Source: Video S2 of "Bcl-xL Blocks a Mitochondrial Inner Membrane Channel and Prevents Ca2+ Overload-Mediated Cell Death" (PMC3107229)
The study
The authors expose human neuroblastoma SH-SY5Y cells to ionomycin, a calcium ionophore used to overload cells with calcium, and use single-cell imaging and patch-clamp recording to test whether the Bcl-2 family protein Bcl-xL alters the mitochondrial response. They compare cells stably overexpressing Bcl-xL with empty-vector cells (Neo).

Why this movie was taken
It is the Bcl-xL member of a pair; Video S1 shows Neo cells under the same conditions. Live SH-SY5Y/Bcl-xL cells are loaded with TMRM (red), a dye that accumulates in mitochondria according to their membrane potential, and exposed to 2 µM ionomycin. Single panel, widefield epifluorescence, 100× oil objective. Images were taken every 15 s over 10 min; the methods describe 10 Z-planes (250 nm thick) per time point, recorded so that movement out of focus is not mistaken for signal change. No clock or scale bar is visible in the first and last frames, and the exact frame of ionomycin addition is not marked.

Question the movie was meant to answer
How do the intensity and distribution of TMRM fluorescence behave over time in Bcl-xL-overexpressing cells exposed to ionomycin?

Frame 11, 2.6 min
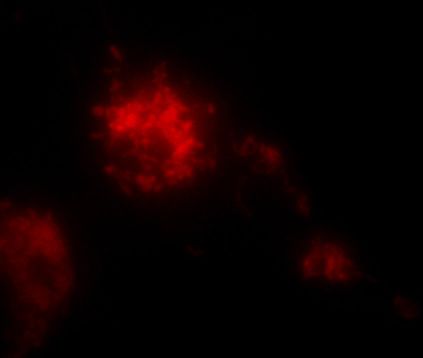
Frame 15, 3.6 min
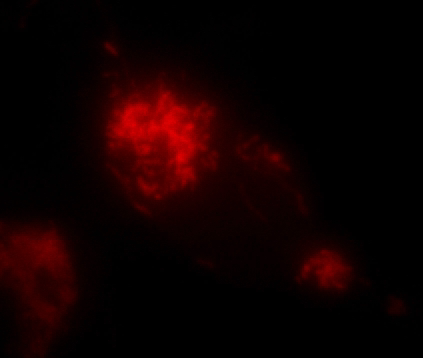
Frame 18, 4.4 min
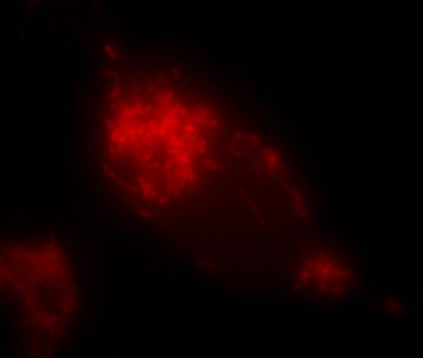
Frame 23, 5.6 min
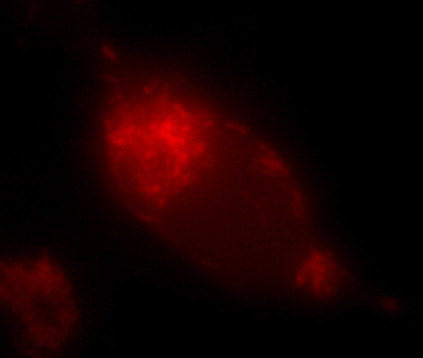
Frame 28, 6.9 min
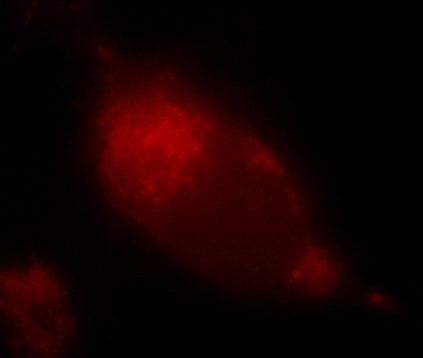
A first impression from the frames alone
Haze rises and the whole cell brightens for minutes before the mitochondria dim. Seen: diffuse TMRM appears at about 2.8–3.1 min and climbs to 5.6 min. The central mass does not dim at first, and the notes measure whole-cell signal about 80% above its 2.3 min low. Known: unquenching of TMRM released from mitochondria can raise whole-cell fluorescence. Inference: loss of potential may start near 3 min, well before mitochondrial brightness falls, so mitochondrial intensity alone would date it too late. Plasma-membrane hyperpolarisation, for example through calcium-activated potassium channels, could instead load extra dye into a still-polarised cell. The two readings imply opposite mitochondrial states.

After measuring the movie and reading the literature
Cell brightens as mitochondrial dye leaks out
In both calcium-overloaded cells that lay almost wholly in view, total glow of a mitochondrial dye rose (by about 80% and 30%) as the dye spread through the cell, and in one of them raw mitochondrial brightness stayed up for almost three minutes after the spread began.

What cannot be settled comes first. No ratio, lifetime, plasma-membrane dye, dose series or final uncoupler exists for these movies. Dye unquenching is therefore an inference, not a measurement.

TMRM gathers in charged mitochondria. In the main Bcl-xL cell, total glow rises 83% from its low at 2.3 min to its peak at 5.9 min, and haze fills the clear nuclear area from 2.7 min. The first reader's observation is real. Lamp drift, saturation and repeated frames do not explain it; hidden black level could cut it to about 32% but not remove it.

The wording 'before the mitochondria dim' needs care. Haze lies over the mass and props up its raw brightness until 5.5 min. Fine contrast turns down at 3.7 min and mitochondria minus nucleus at 3.9 min. Mitochondria are losing dye during most of the brightening. Two measurements sit awkwardly: the net mitochondrial signal had already drifted down 14% before haze appeared, and contrast breaks about a minute after haze.

Brightening occurs in 2 of 2 near-whole cells, this one and the Neo cell (14–29%, depending on black level). The long delay is in only 1 of 2: in Neo, contrast and raw brightness fall almost together. Two cut-off Neo cells brighten in view but cannot be summed. A second Bcl-xL cell keeps its pattern and merely fades. That fits brightening accompanying release, but it is one partial cell.

Release of quenched dye from partly depolarising mitochondria is the best explanation, about 75%. Extra dye loading by plasma-membrane hyperpolarisation is less likely because cells were washed and no bath dye is listed, though a brief early contribution is possible. Against my reading, the stated 4 nM load should not self-quench, and a calcein-loaded Bcl-xL cell also brightens 2.5-fold while rounding, so shape or optics may contribute.

Fig. 5d shows the haze; Fig. 5e subtracts the nucleus as background, so it mixes haze gain with mitochondrial loss yet turns down earlier than raw brightness. The text read does not discuss the haze or quenching.

The principle is known. PMC3587568 shows FCCP lowering mitochondrial TMRM while whole-cell fluorescence rises, with ratiometric unquenching. PMC5776080 and PMC4942067 give the same logic for rhodamine 123. What is left is a new setting and one cell's timing: a useful caution about dating depolarisation, not a new mechanism and not evidence about Bcl-xL.

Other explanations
(1) Plasma-membrane hyperpolarisation loading more dye into still-polarised mitochondria, about 10%. For: haze precedes contrast loss by about 1 min, so a brief early contribution is possible. Against: washed cells, no bath dye listed; contrast falls through most of the rise and stain ends diffuse. The non-brightening neighbour does not decide it, because cells may differ.
(2) Focus, thickness or projection change, about 10%. For: cells move, the mass blurs, blur itself lowers contrast, the files do not say whether frames are planes or projections, and in S4 calcein a Bcl-xL cell brightens about 2.5-fold while rounding with granules still visible. Against: haze is outlined by the cell and fills the nucleus; widefield total light is nearly focus-independent; small peripheral mitochondria remain visible.
(3) Display black level or gamma alone, about 5%: changes the size (32–83%; Neo 14–29%), does not abolish it.
(4) Dye bound in cytosol or nucleus simply brighter than in matrix: not separable from quenching here; same mitochondrial meaning.

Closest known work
Nearest: PMC3587568 (opened). Hippocampal neurons, 100 nM TMRM: FCCP lowers mitochondrial signal, raises adjacent cytosol and raises whole-cell fluorescence (8 cell bodies); 573/546 ratio rises in 5 of 5 cells, showing unquenching. Same: redistribution with whole-cell brightening. Differs: uncoupler not ionomycin, neurons not SH-SY5Y, no Bcl-xL, quenching tested. 
PMC5776080 (opened): FCCP dequenching of rhodamine 123 raises cytoplasmic signal to 274%. Same principle, other dye.
PMC4942067 (opened): quench-mode rhodamine 123 should be read over mitochondrion-free areas; plasma-membrane potential contaminates readings. Same caution, beta cells.
PMC10627182 (opened): nothing on quench. PMC3115691 and PMC5864235 not available.
Left as new: only the ionomycin/SH-SY5Y setting and the timing offset in one Bcl-xL cell.

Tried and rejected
Lamp or exposure drift, saturation, repeated frames, gamma, black level. The Neo edge cell's x3.2 was withdrawn as whole-cell evidence: its mitochondria lie partly outside the frame, though its visible mitochondrial excess over nucleus falls from 55 to 6 in six frames. Far cluster rejected (contracts, sits in halo); tip and upper-left mitochondria too noisy. Bcl-xL neighbour total is confounded by drift (rises to 1.08, then falls to 0.66), so pixel medians and its dark hole were used. Neo clipping: setting clipped pixels to 350 leaves x1.29. My earlier claim that the effect is common to the cells in both movies is narrowed to the counts given.

